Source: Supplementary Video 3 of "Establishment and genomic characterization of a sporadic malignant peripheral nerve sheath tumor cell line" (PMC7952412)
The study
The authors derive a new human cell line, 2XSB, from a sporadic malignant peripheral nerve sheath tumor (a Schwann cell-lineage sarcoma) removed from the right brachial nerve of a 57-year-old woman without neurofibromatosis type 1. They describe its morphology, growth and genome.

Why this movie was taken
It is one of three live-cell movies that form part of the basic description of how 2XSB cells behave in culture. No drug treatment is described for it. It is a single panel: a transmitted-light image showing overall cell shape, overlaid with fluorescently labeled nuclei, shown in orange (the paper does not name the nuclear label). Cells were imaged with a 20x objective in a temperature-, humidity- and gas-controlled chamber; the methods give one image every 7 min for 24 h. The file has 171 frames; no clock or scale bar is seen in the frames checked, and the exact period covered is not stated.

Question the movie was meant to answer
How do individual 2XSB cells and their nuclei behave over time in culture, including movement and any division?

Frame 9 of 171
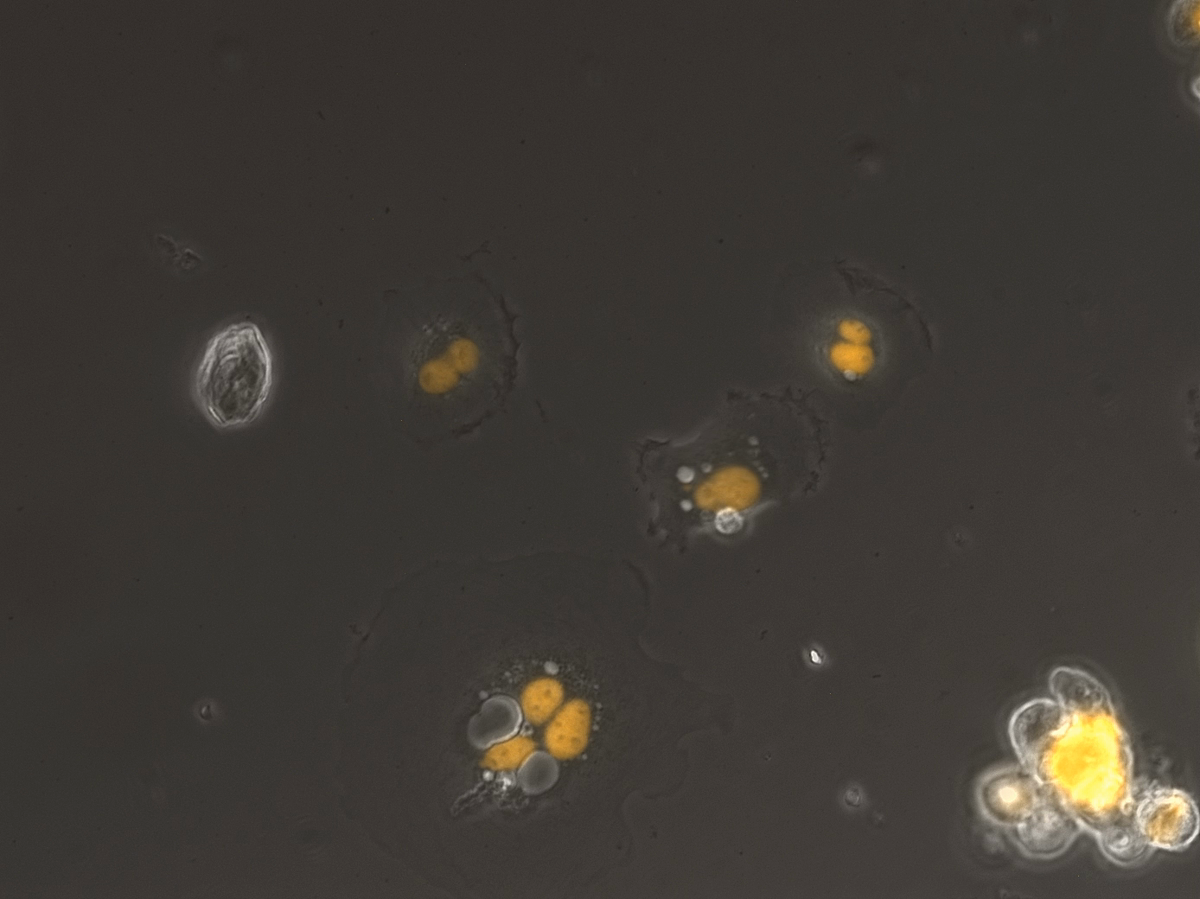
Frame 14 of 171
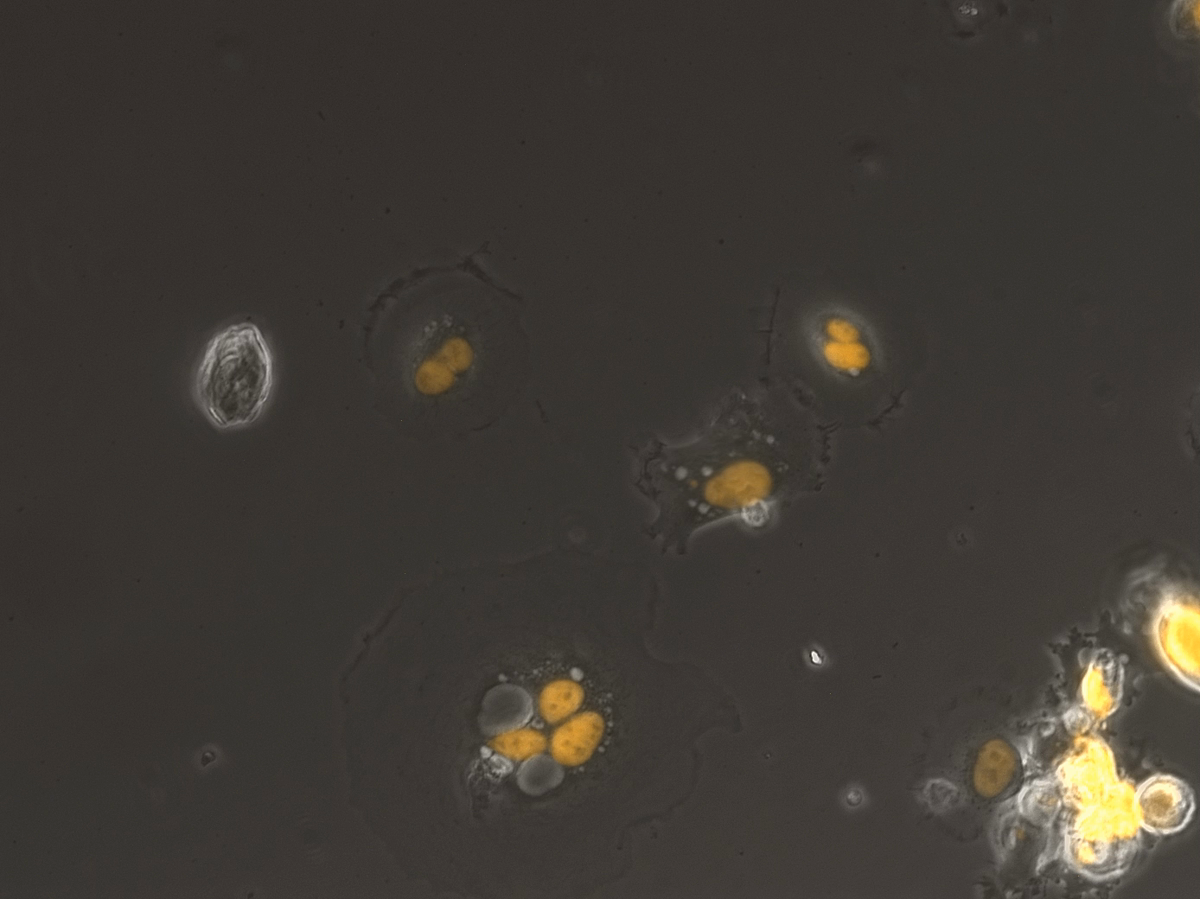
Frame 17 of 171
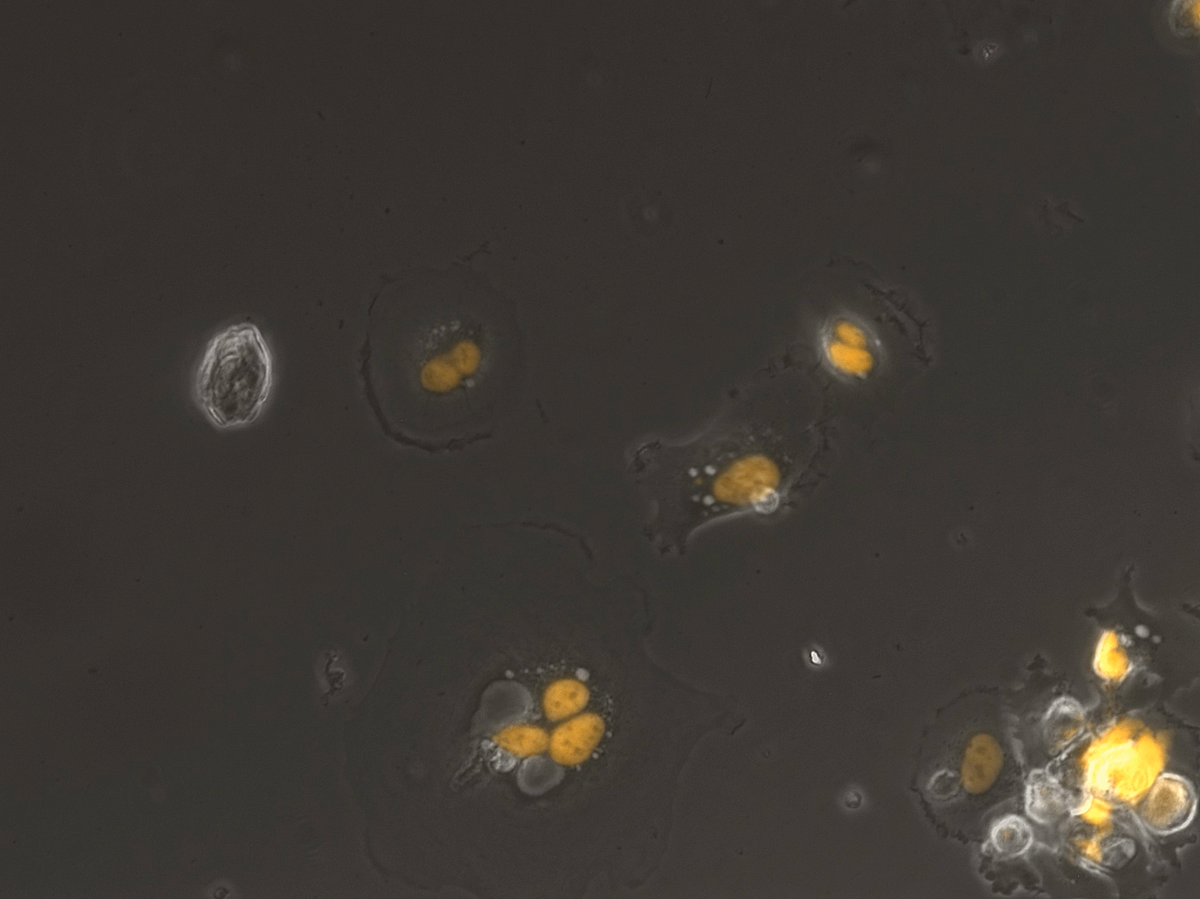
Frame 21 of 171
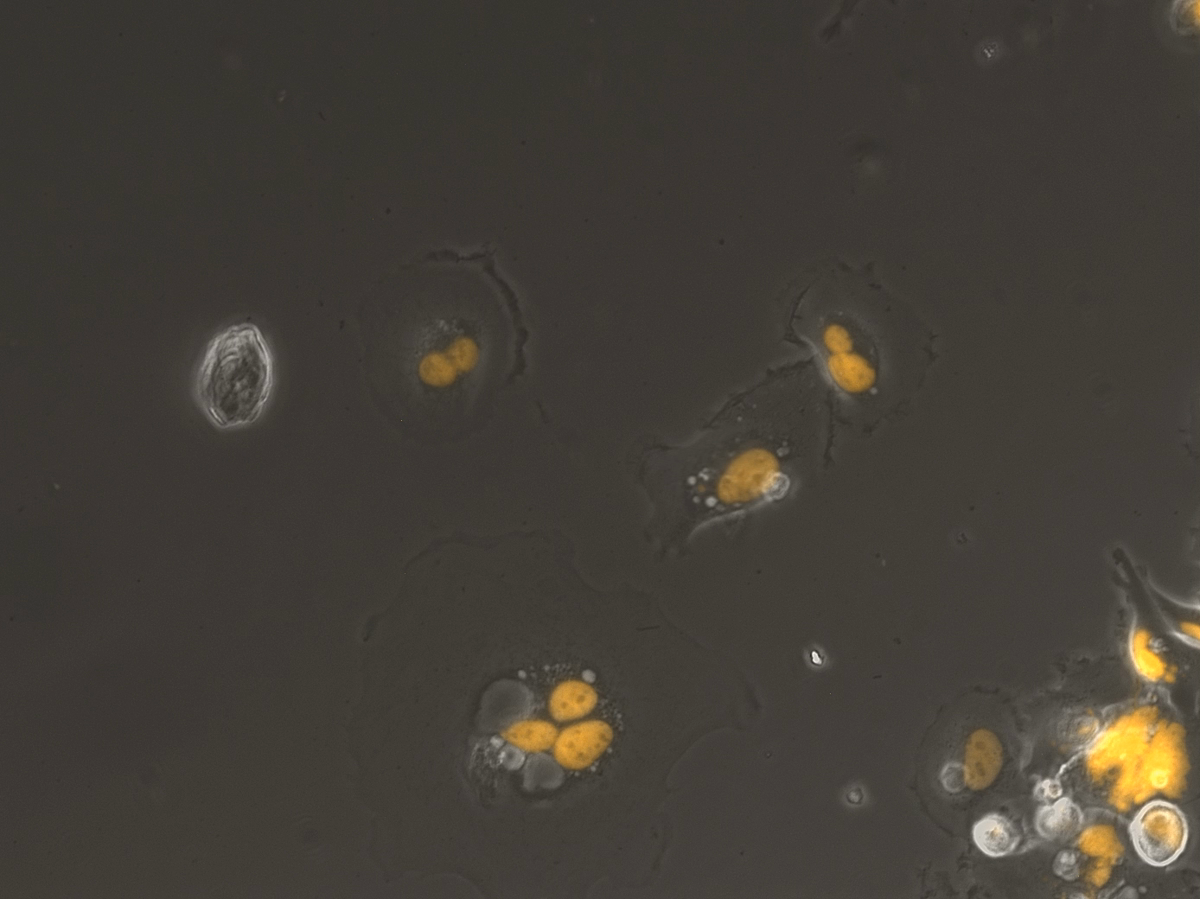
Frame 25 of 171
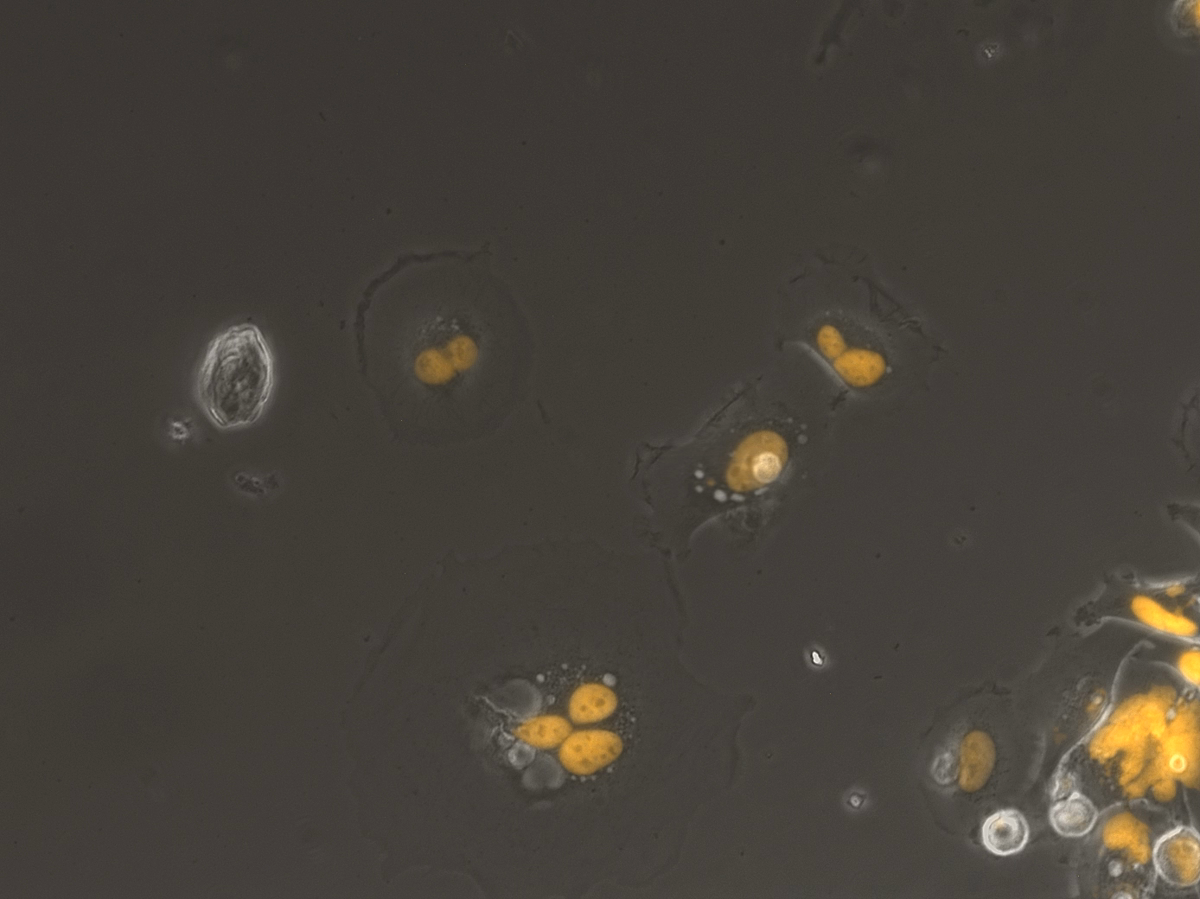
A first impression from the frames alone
Near DNA-free bodies appear where the giant cell blebbed and then round and spread on their own for hours. Bright round bodies with only specks of label lie where the giant cell's blebs had been at frame 25. They flatten (30 to 35), and later show a ringed sphere (39), flat pieces (44), paired spindles (49), a sphere (53 to 54) and thin spindles (59 to 65), out of step with each other. Adhesion, contraction and respreading need a working cortex and energy supply, so passive debris is unlikely. My inference is that violent blebbing, or a spindle pole that received almost no chromatin, released cytoplasts that kept motile for several hours. Their origin in a bleb is not tracked end to end. Anucleate fragments can crawl in other cell types, but spontaneous release during an abnormal partition of this tumor line is not in the background.

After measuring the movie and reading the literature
Dividing giant tumour cell sheds nearly nucleus-free moving bodies
When one giant tumour cell divided abnormally, two pinched-off bodies nearly as big as small cells, holding only specks of the nuclear label, went on rounding up, flattening and stretching into spindles for about six hours.

What cannot be tested comes first: no membrane, spindle, lamin or energy marker exists in this movie, the nuclear label is unnamed, and there is one giant-cell division in three movies. How the bodies were cut off is therefore untested.

What is seen is this. An untreated giant tumour cell, full of nuclear label, throws out lobes at frames 8-12. Its label splits into several masses, and by frame 20 there is a large multi-lobed nucleus, smaller labelled daughters and several pale round bodies. Two bodies were followed.

Body A can be traced to the giant by one tiny orange speck. The speck is in a lower-left lobe at frame 10 and is found in 51 of 56 frames to frame 65, as the lobe becomes a free-looking sphere by frame 17. The small cells flanking the giant at frame 1 are both labelled, and the left one becomes the oval-nucleated cell. Body B comes from neighbouring lobes with several fainter specks, by eye only.

Neither body shows a nucleus. A's speck is 3.3-4.1% of the oval nucleus nearby, and the same mask finds at least 17 times more label in rounded cells of the other movies. Yet A is 48-58 pixels wide against 61-81 for those cells.

They behave like cells. A is round at frames 22-28, flat at 34-35, round at 39-40, spread or spindle-shaped at 45-57, round at 58-60 and flat at 65. Debris measured the same way does not change. B alternates out of step and leaves as a spindle. Against this, the tag is missing at 58-60, exactly when A rounds for the third time, and it dims towards the end. A's final fate is unknown, and a spiky fragment nearby looks as if it is dying.

The best reading is that abnormal many-way division pinched off cytoplasm with few or no chromosomes. Bleb shedding or retraction is the main rival.

The source paper reports this division 'into multiple cells' but, in the passages retrieved, not the near label-free bodies; Figures 2 and 5 do not show it. The nearest paper opened, on blebbisomes, describes nucleus-free motile bodies up to 20 micrometres, left behind by one retraction. What remains new is a body traced from a lobe of a dividing giant cell. Two small-cell divisions in the other movies gave four nucleated daughters of four. It is a new case of a known kind.

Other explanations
1. Pre-existing small cells beside the giant, about 0.05. Against: both neighbours at frame 1 are labelled and the left one is accounted for; A is traced to a lobe at frames 9-10. For: B is not measured back, and a body hidden above or below the giant cannot be excluded.
2. Apoptotic bodies or passive debris, about 0.08. For: beaded vesicles and a spiky fragment at frames 69-110. Against: smooth respreading into spindles with ruffled tips; debris measured the same way does not change.
3. Bleb shedding or blebbisome-type retraction, not division-linked, about 0.12. For: similar size limit, no nucleus, activity. Against: release coincides with label splitting; blebbisomes are described as left behind by one retraction and not from blebs. No membrane or spindle marker separates these here.
4. Very small cells with a dim or out-of-focus nucleus, about 0.05. Against: A's label stays near 4% of a neighbouring nucleus in flat and round states.

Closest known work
NEAREST, opened by passages: PMC11906356, blebbisomes. Same: no nucleus, motile and active, average 10 and up to 20 micrometres, from normal and cancer cells. Differs: released by a single retraction and explicitly not from blebs; one of its videos shows release before a division. LEFT AS NEW: near label-free bodies produced during an abnormal giant-cell division, with one traced from lobe to hours of rounding and respreading.
PMC7952412 (source, opened by passages): reports the same division, not the near label-free bodies.
PMC2289843 (opened by passages): multipolar cancer mitoses share DNA unequally (18-46% in tripolar, 16-34% in tetrapolar). Differs: no near-empty daughter in the passages read, no motile fate.
PMC9957731 (opened by passages): live imaging of giant cancer cells with nuclear budding and fragmentation; no hit for anucleate or cytoplast.
PMC11394378 (opened; no keyword match).
PMC6721694 (multipolar divisions of heated polyploid cells) and PMC12341899 (migration of enucleated cells): abstracts only.
From general knowledge, not tested here: artificially enucleated cytoplasts crawl and spread for hours, and chromosome-free daughters can form in aberrant divisions.

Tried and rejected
Oval-nucleated cell as a product of the division: rejected, it is the left neighbour of frame 1. Speck links at 68-69 rejected as identity switches. First speck ratio (4.6-5.7%) used a distant background and was replaced by a local one (3.3-4.1%). Threshold diameter at frame 25 merged with the giant and was re-done. Debris control misplaced in a check (all near zero) and re-done in a check. Share of the giant's label not given because of saturation. Nucleus-free daughter sought in both other movies: none; the dim cell at movie 2 frame 56 has a compact nucleus. Late fate unresolved: B leaves the lower edge as a spindle near frame 80; the spiky fragment at frames 69-110 looks degenerate and may or may not be A, so A's final survival is unknown. Ten literature searches, the last one without a closer match.

